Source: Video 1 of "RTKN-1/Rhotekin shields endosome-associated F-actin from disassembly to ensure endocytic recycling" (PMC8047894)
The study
The authors study how actin filaments associated with endosomes relate to endocytic recycling, the return of internalised membrane proteins to the cell surface, in intestinal epithelial cells of living C. elegans. They compare wild-type worms with mutants lacking RTKN-1, the worm Rhotekin.

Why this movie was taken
It is the wild-type recording of a pair; the other video shows the rtkn-1 mutant. Young adult animals (24 h after the L4 stage) co-express two intestinal markers. Green is GFP-Utrophin-CH, a probe that binds F-actin. Red is hTAC-mCherry, a clathrin-independent recycling cargo (human interleukin 2 receptor alpha chain) that labels the endosomal membranes carrying it. Single panel, both channels merged, live confocal imaging. One frame every 1.5 s over 123 s; the number at top left is the time in seconds. No scale bar is drawn in the frames; the caption refers to the figure for scale, and the field width is not stated.

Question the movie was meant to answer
How do the hTAC-labelled structures behave over time, and how does their behaviour relate, if at all, to the F-actin structures around them?

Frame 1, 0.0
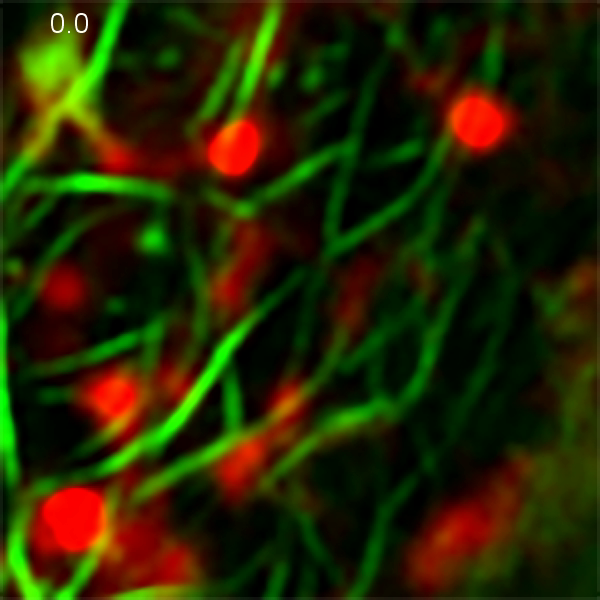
The intestinal epithelial cell is sorting membrane proteins it has internalised, and this recording follows one cargo against the cell's actin. hTAC enters without clathrin, reaches endosomes and is carried back to the plasma membrane. In worm intestine, other work shows that this basolateral return depends on regulators such as RAB-10 and RME-1, with tubular endosomes that concentrate cargo and shed carriers. Actin filaments could give these membranes tracks, anchors, or force for pulling tubules and cutting them. In this wild-type worm RTKN-1 is present, so the movie sets the normal behaviour against which the mutant will be judged.

At the start, Utrophin-CH shows F-actin as an open, branching network of long cables, probably bundles, since single filaments would not be resolved as such, plus a few short pieces and dots. hTAC is concentrated in several compact, rounded endosomes, with weaker, irregular or elongated patches that may be tubular membrane or endosomes out of focus. Many lie against cables: in the close-up, one bright endosome sits at the end of a curved cable that joins others at a junction. Other hTAC patches lie in gaps in the mesh. Proximity in one optical section does not prove attachment; whether the endosomes move, and whether along cables, needs time.

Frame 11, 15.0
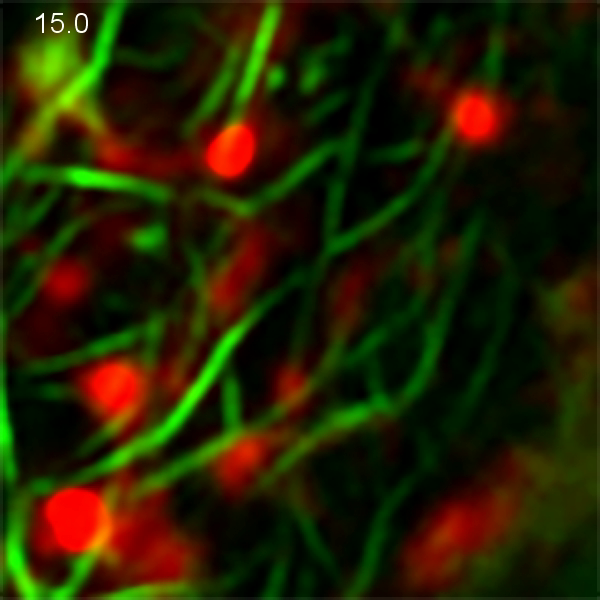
Over these 15 s the large endosomes stay where they are, as if held by the network, and none makes a directed run along a cable. Each bright hTAC endosome moves by no more than about half its own diameter, and those touching cables keep the same neighbours. Free vesicles this large would also diffuse slowly in crowded cytoplasm, so staying put does not yet prove tethering by actin. The F-actin scaffold is equally persistent: the main cables and junctions survive with slight bending, which fits stabilised, crosslinked bundles, although filaments inside them could turn over unseen.

Smaller structures are livelier. A smaller endosome beside a central cable becomes more compact and shifts away from its larger neighbour as the weak hTAC signal between them fades, perhaps a connecting tubule retracting or leaving focus. An isolated Utrophin-CH dot changes from round to elongated, suggesting local remodelling or tilting of a short actin assembly. No endosome clearly divides or fuses.

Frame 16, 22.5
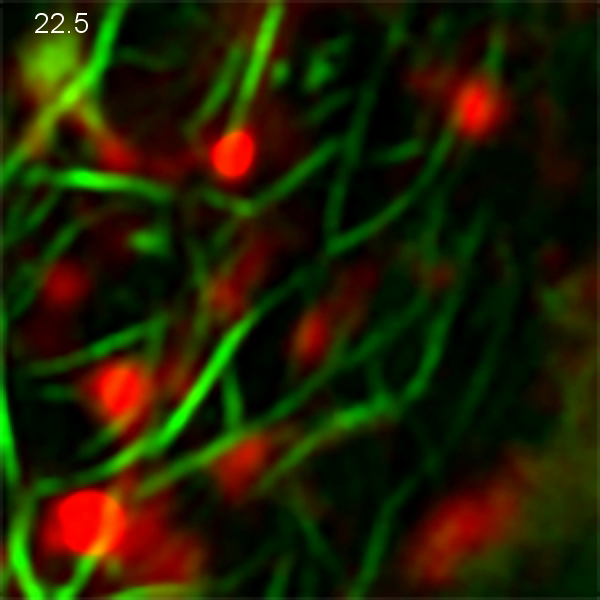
A small hTAC endosome, probably the one that had begun leaving its larger neighbour, now makes a short directed move of about 1.3 of its own lengths while the cables around it barely shift, so tissue drift cannot explain it. It creeps until about 16.5 s, then stretches to roughly one and a half times its length along its path and advances fastest between 18 and 21 s, at about 0.3 lengths per second, before slowing and becoming compact. Stretching in the direction of travel suggests a pulling force on deformable membrane. It leaves the cable it had been beside but keeps within about half its own width of a thin, faint Utrophin-CH strand that crosses the gap, so a myosin on actin is possible. So is a motor on unlabelled microtubules, which other work implicates in forming hTAC tubules in this tissue (PMC8219167).

A much smaller hTAC punctum, in view beside another cable since about 3 s, moves in the same period. From about 13.5 s it drifts toward a short arm of dim, branching hTAC membrane, reaches it by about 19.5 s and can no longer be told apart. Docking or fusion would do this; overlap in depth would look the same. Large endosomes remain confined, though not fixed: the largest creeps by about a fifth of its diameter and increasingly overlaps the cable on its flank, while another stays at its cable's end.

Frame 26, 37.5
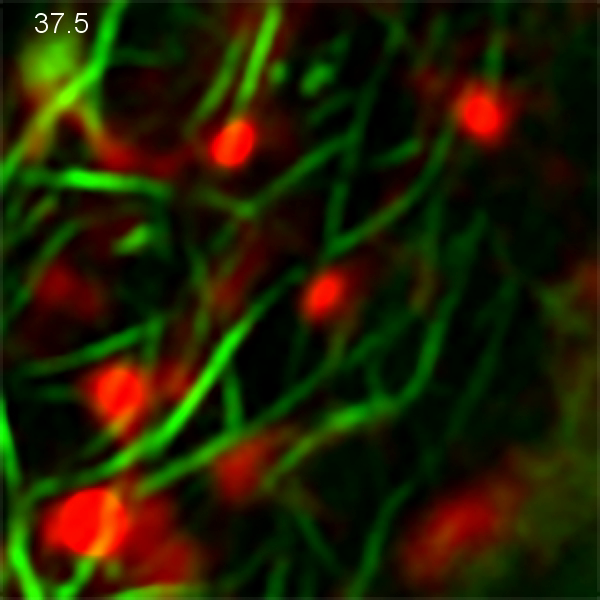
A small hTAC endosome in the central gap, probably the one that moved earlier, keeps travelling the same general way by about its own length, toward the junction of the curved cable. It decelerates gradually throughout and stops short of the junction. As it moves, its hTAC signal strengthens to the top of the display range, so it is probably rising into focus or gathering cargo. It passes alongside a dim, elongated hTAC strand that has lain here since the start. The endosome increasingly covers this strand, which keeps about the same brightness where it can still be seen, so there is no sign that it is being drawn in. The two may be linked parts of one tubular endosome or simply neighbours.

The endosome at the end of a straight bundle was still until about 28 s, then stepped about a fifth of its diameter toward that bundle and stayed there. The bundle itself barely moved, so this is local motion along its axis, compatible with an actin-linked pull, though other motors are possible. The bright endosome at the far end of the curved cable instead starts to edge away from that cable after about 33 s. Other large endosomes remain confined. The main actin bundles persist, but the isolated Utrophin-CH piece keeps lengthening and tilting, so small actin assemblies remodel or reorient faster than the scaffold.

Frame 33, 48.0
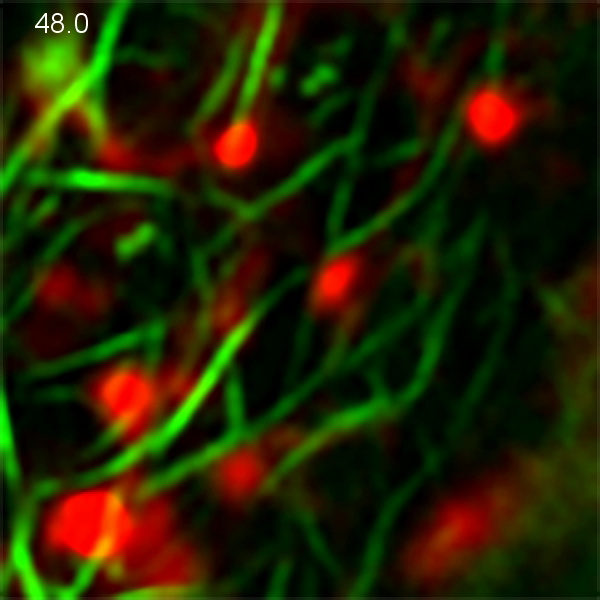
An hTAC tubule now shows clearly between the small endosome and the dim hTAC membrane ahead of it, so the endosome appears to be part of a connected membrane system and not a free vesicle. Only a trace earlier, the thin thread is continuous by about 39 s. It crosses the curved cable just beyond the junction, then leaves the cable toward the tip of a short Utrophin-CH strand. Other work describes interconnected hTAC tubules in this tissue (PMC8219167), with RAB-10 and EHBP-1 bridging such membranes to actin (PMC4894640).

The small endosome almost halts between 42 and 45 s, then speeds up and advances about a fifth of its length, so that by 48 s its leading end touches or overlaps the junction, which hardly shifts. This stop-and-go motion suggests intermittent motor engagement, tension in the tubule, or release from a local obstacle. Arrival at actin does not show that actin did the pulling. The weaker hTAC behind it is the strand it has been passing, not membrane newly drawn out.

At the far end of the curved cable, a bright endosome shifts about a fifth of its diameter away from the cable, mostly before 42 s, which argues against a steady pull toward this cable and fits a loose tether or competing forces. A dim hTAC arch nearby, present earlier, is more pronounced. The main actin scaffold and the largest endosome remain nearly stationary.

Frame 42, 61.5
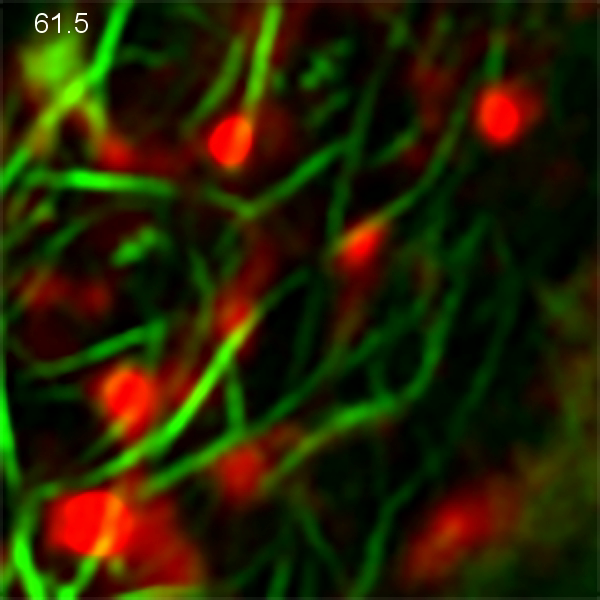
The small hTAC endosome now leaves the junction and moves into the line of the hTAC tubule ahead of it, where that tubule crosses the curved cable. It slows until about 54 s, then speeds up and flattens into a wedge against the cable, travelling in all about its own length while the cable and junction hardly shift. Its centre keeps within about a fifth of its length of the course the tubule took at 39-48 s. Tubule and cable lie close together here, so guidance by actin, by the membrane itself or by an unseen microtubule under both cannot be told apart.

The tubule changes as the endosome enters it. A bead of hTAC gathers beside the tip of the short Utrophin-CH strand by about 54 s, and the thread between bead and endosome thins until it is barely visible at 61.5 s. Membrane may be flowing into the two swellings as the tubule shortens, or the thread may be leaving focus. The faint hTAC behind the endosome is the older strand, so it is no evidence of a rear tether.

Elsewhere, a weak hTAC patch at the central cable becomes several times brighter and more compact, through cargo concentrating or membrane entering focus. The larger endosomes remain confined, and the isolated Utrophin-CH piece becomes two-lobed while the long bundles persist.

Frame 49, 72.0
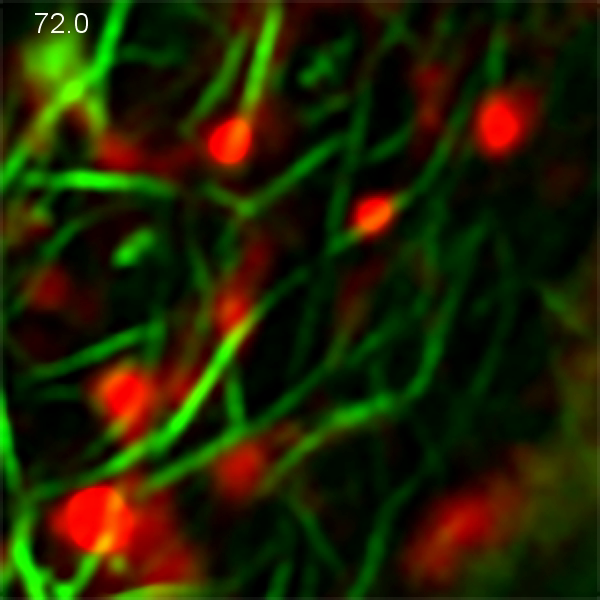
The small hTAC endosome moves along the curved cable, crosses it and nearly stops. From 61.5 to about 66 s it slides away from the junction at a steady pace without lengthening, then slows, rounds up and hardly moves after about 69 s, covering about two thirds of its length. Its centre approaches from one side, meets the Utrophin-CH line at about 66 s and is beyond it by 72 s, so the line seems to run through the body. An endosome held on one face of a bundle would stay on that side. Crossing it fits better with passing over or under the actin, or with a loose attachment, while following the course of the earlier tubule. Actin-guided movement remains possible, but the overlap alone is weak evidence for it.

Behind the endosome, the hTAC signal bridging it to the older strand fades from about 66 s and leaves a dark gap by 72 s. That strand was there before the endosome passed and keeps much the same brightness, so the simplest reading is two neighbouring structures parting. A short connection could still have been cut or have thinned below detection.

The largest endosomes stay confined. One short Utrophin-CH piece regains a compact rod shape, so its earlier irregularity was not steady disassembly.

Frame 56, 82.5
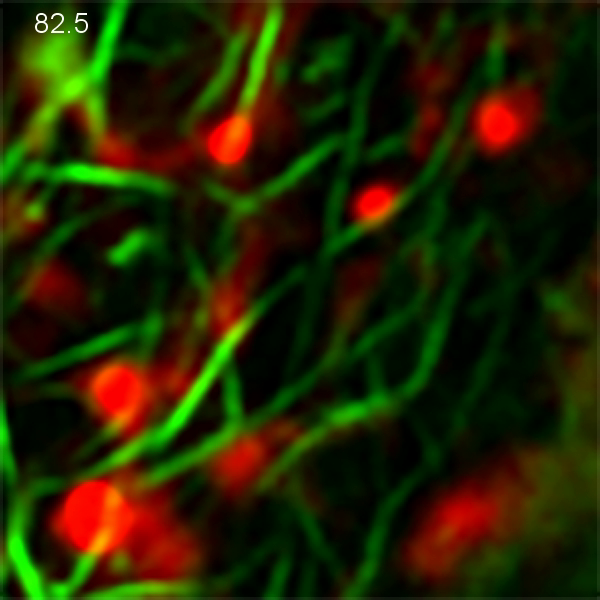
The small hTAC endosome makes no further run and stays next to the curved cable, but keeps slipping slowly. It shifts by about a quarter of its length, about as much across the cable as along it, so that Utrophin-CH now marks one flank instead of running through its middle. This continues the crossing that began earlier: the endosome is passing from one side of the actin to the other. A short, flexible tether would allow this, as would rolling on the bundle, and some of the earlier overlap may have been optical, so attachment is not shown. The older hTAC strand behind it is now separated by a dark gap, and another dark gap divides it from the hTAC beads ahead.

The neighbouring large endosome, partly rimmed by Utrophin-CH, shifts slightly together with the short actin bundle beside it, mostly before 78 s, while the brighter long cable nearby moves less. This suggests local mechanical coupling, though cytoplasmic flow could carry both.

At the central cable, the hTAC patch that had become compact fades and spreads again, favouring passage through focus or reversible tubule reshaping over lasting cargo concentration. The main scaffold and largest endosomes remain confined.

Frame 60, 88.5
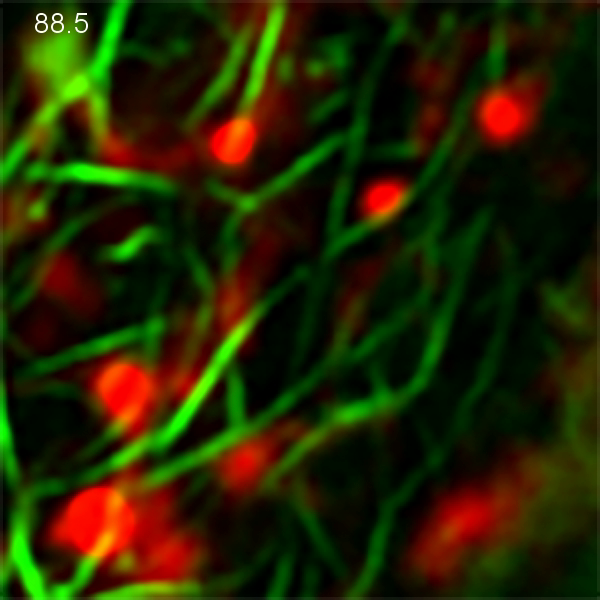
The largest hTAC endosome changes shape without leaving its place. From about 84 s a blunt, tapering bulge stands out again from the flank opposite the Utrophin-CH bundle that crosses it; it is clear by 85.5 s and remains at 88.5 s. Weaker hTAC membrane sat on this flank through the first minute and had thinned by about 81 s, so the bulge is a partial return, not a new outgrowth. It could be the base of a tubule that is repeatedly drawn out, perhaps while actin holds the other side, but a neighbouring membrane moving through focus would look similar. No carrier separates.

The small endosome beside the curved cable resumes a slow creep, by roughly a fifth of its length beyond the slight shift shared by the field. This time it moves mainly along the cable, with Utrophin-CH still on the same flank. The earlier halt was therefore a pause, not permanent capture; a loose, sliding attachment fits, though diffusion beside the bundle is possible.

The isolated short actin piece thins, lengthens and bends into a wave, suggesting a flexible assembly reoriented or strained by local forces, while the long bundles persist.

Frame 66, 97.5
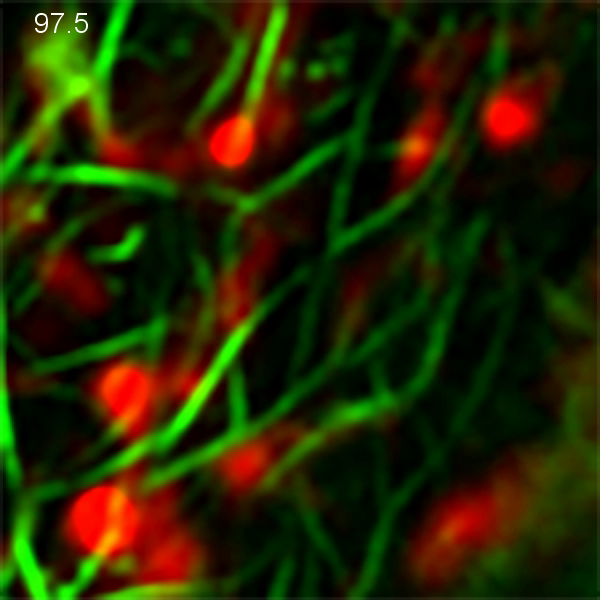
The small hTAC endosome now joins the hTAC membrane ahead and is drawn out into a tubule that leaves the curved actin cable. A dark gap separates the two until about 90 s. A thin hTAC bridge appears at 91.5 s and is strong by 93 s while the body stays behind; by 94.5 s the body has thinned into a streak about twice its earlier length, and by 96 s the rear has let go. Speed peaks at about 0.4 body lengths per second. At 97.5 s the membrane is shorter again, about one and a half original lengths further on, beside the tip of a short Utrophin-CH strand. Only the rear of the streak lies against the curved cable; the front veers off along the course of the tubule seen at 39-48 s, and the cable, which hardly moves, is left bare.

Front first, rear last suggests pulling against a rear attachment, by a motor on actin or an unseen microtubule, or membrane being hauled in as a tubule shortens. Total hTAC signal around the streak falls only slightly as its peak dims, so most of the dimming is membrane spreading out and not loss from focus. The bridge makes exchange or fusion with the membrane ahead plausible, but overlap in one section cannot be excluded.

The largest endosome's bulge withdraws and it rounds up without visibly releasing a carrier, so that deformation was reversible.

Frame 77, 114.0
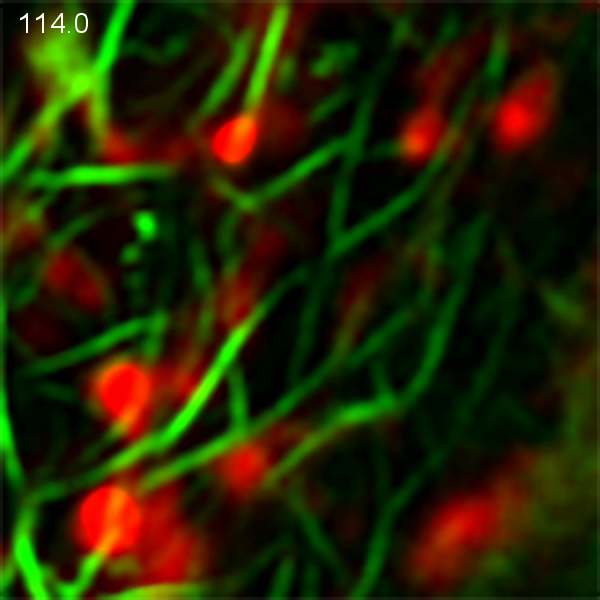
The small hTAC endosome relaxes after its run and parks. Its streak shortens into a compact body mostly by 100.5 s, then barely moves beside the tip of the short Utrophin-CH strand, as expected once pulling stops and membrane tension rounds it up. It remains brighter than the hTAC membrane ahead, so the two have not blended completely, but the signal between them never returns to dark: a neck persists, as if endosome and tubule stayed connected or closely apposed. Behind it, the stretch it travelled holds no detectable hTAC, so the membrane moved as one piece and left no residue. This is another pause at actin, with capture still unproven.

The isolated short actin piece changes most. Its wave swings upright by about 105 s; by 108 s it is a bright dot joined to a smaller one, with a faint beaded trail, and the dots then separate slightly. Severing and local disassembly could do this, but a tilted, flexible bundle crossing focus would look similar.

The endosome beyond the curved cable has carried faint membrane on one side since about 63 s, and from about 100.5 s this brightens into a distinct lobe that persists, either membrane drawn outward or a neighbour entering focus. The other large endosomes and long bundles stay confined.

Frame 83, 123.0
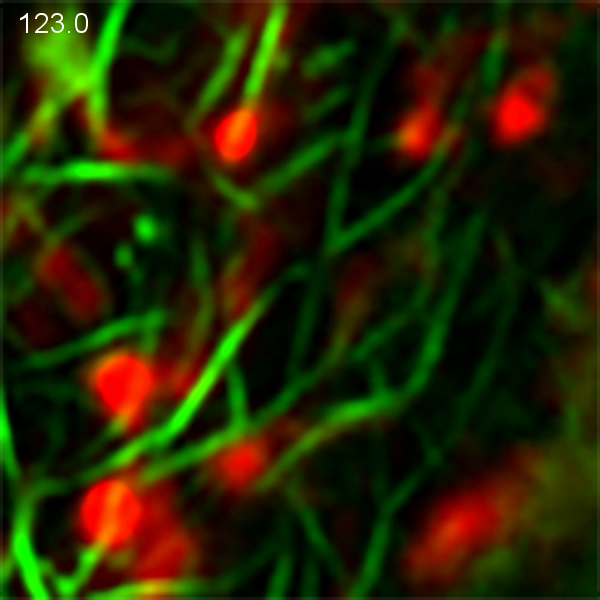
The intestinal cell ends the recording with its endosomes mostly held in place, as expected if recycling membrane spends long pauses in the actin mesh between brief moves. The small hTAC endosome makes no new run and remains beside the tip of the short Utrophin-CH strand, still joined by hTAC signal to the membrane ahead and shifting little beyond the slight drift shared by the field. At the neighbouring endosome, the dimmer lobe becomes more distinct from the bright body, but they still touch: an incipient constriction or two overlapping endosomes, not a visible fission. Since the start this endosome has crept about three quarters of its diameter away from the curved cable it once touched, so even large endosomes are not fixed to one bundle.

The two Utrophin-CH dots separate slightly further, the smaller becoming rounder as the faint trail breaks up. Their persistence as separate spots makes severing or partial disassembly somewhat more plausible, though a bundle crossing focus remains possible.

Across the movie, most large endosomes stay confined among persistent bundles, while one small endosome moves intermittently, first beside a thin actin strand and later along the course of an hTAC tubule that crosses a cable. Actin could both restrain and guide membrane, but this recording alone cannot show that it drives recycling or that RTKN-1 is required.

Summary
The intestinal cell returns hTAC to its surface through endosomes and dim tubules lying in a mesh of F-actin cables, probably bundles. Over 123 s this scaffold persists: most main cables and junctions seen at 0 s are still there at 123 s. Most large hTAC endosomes stay confined, though one creeps about three quarters of its diameter away from the curved cable it first touched. The largest shifts onto the bundle at its flank, and weak membrane on its other flank comes and goes.

One small endosome, probably the same throughout, travels in bursts. It leaves a central cable, moving fastest at 18-21 s beside a thin actin strand, and reaches an actin junction by 48 s. A thin hTAC tubule, clear at 39-48 s, runs ahead of it. The endosome follows that course, crosses the curved cable at about 66 s, joins the hTAC membrane ahead at 91.5-93 s, stretches and moves off the cable by 97.5 s, then parks until 123 s. A pull by a motor on actin or on unlabelled microtubules, or shortening of the tubule, would explain this. No fission or fusion is proven.

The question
The movie answers this partly. Most hTAC endosomes stay confined beside or across stable F-actin (compare 0, 72 and 123 s), while one small endosome alternates between pauses and short, directed runs. Its first run keeps close to a faint actin strand (15-33 s). Its later route matches the earlier hTAC tubule better than the curved cable: tubule and path cross the cable once and then leave it. F-actin may therefore guide, hold or simply adjoin these membranes. In the paired rtkn-1 recording, F-actin is sparse and patchy and a bright endosome extends and withdraws long tubules; the hTAC pattern overlaps itself by about 0.35 after some 16 s, against 0.76 after 15 s here. That contrast fits a steadying role for actin, but these are single fields with different content. One travelling endosome, one optical section and no actin perturbation cannot separate these roles, measure recycling or show RTKN-1's contribution.

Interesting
1. The small endosome moves along the course of an hTAC tubule seen up to 50 s earlier, and the vacated stretch holds no detectable hTAC after 99 s. Endosomes may travel by drawing in a tubule, or both may follow one hidden microtubule. I am fairly confident of the shared course, not of the cause. Fast volumetric imaging with RME-1 or microtubule markers, plus acute myosin or microtubule inhibition, would test this.

2. The isolated Utrophin-CH piece goes from a dot to a rod, a wave (88.5 s) and then separate dots (by 108 s, still present at 123 s), while long bundles persist. The cell may keep two actin pools of different stability. Confidence is moderate, since tilting through focus could mimic remodelling. Photobleaching both pools and volumetric imaging would test it, with a second actin probe because Utrophin-CH may stabilise filaments.

3. The largest endosome gradually comes to be crossed centrally by a bundle (0 to 123 s). The bundle might anchor or deform it. The changed overlap is clear; contact is uncertain. Super-resolution or correlative electron microscopy, and laser cutting of the bundle, would test it.

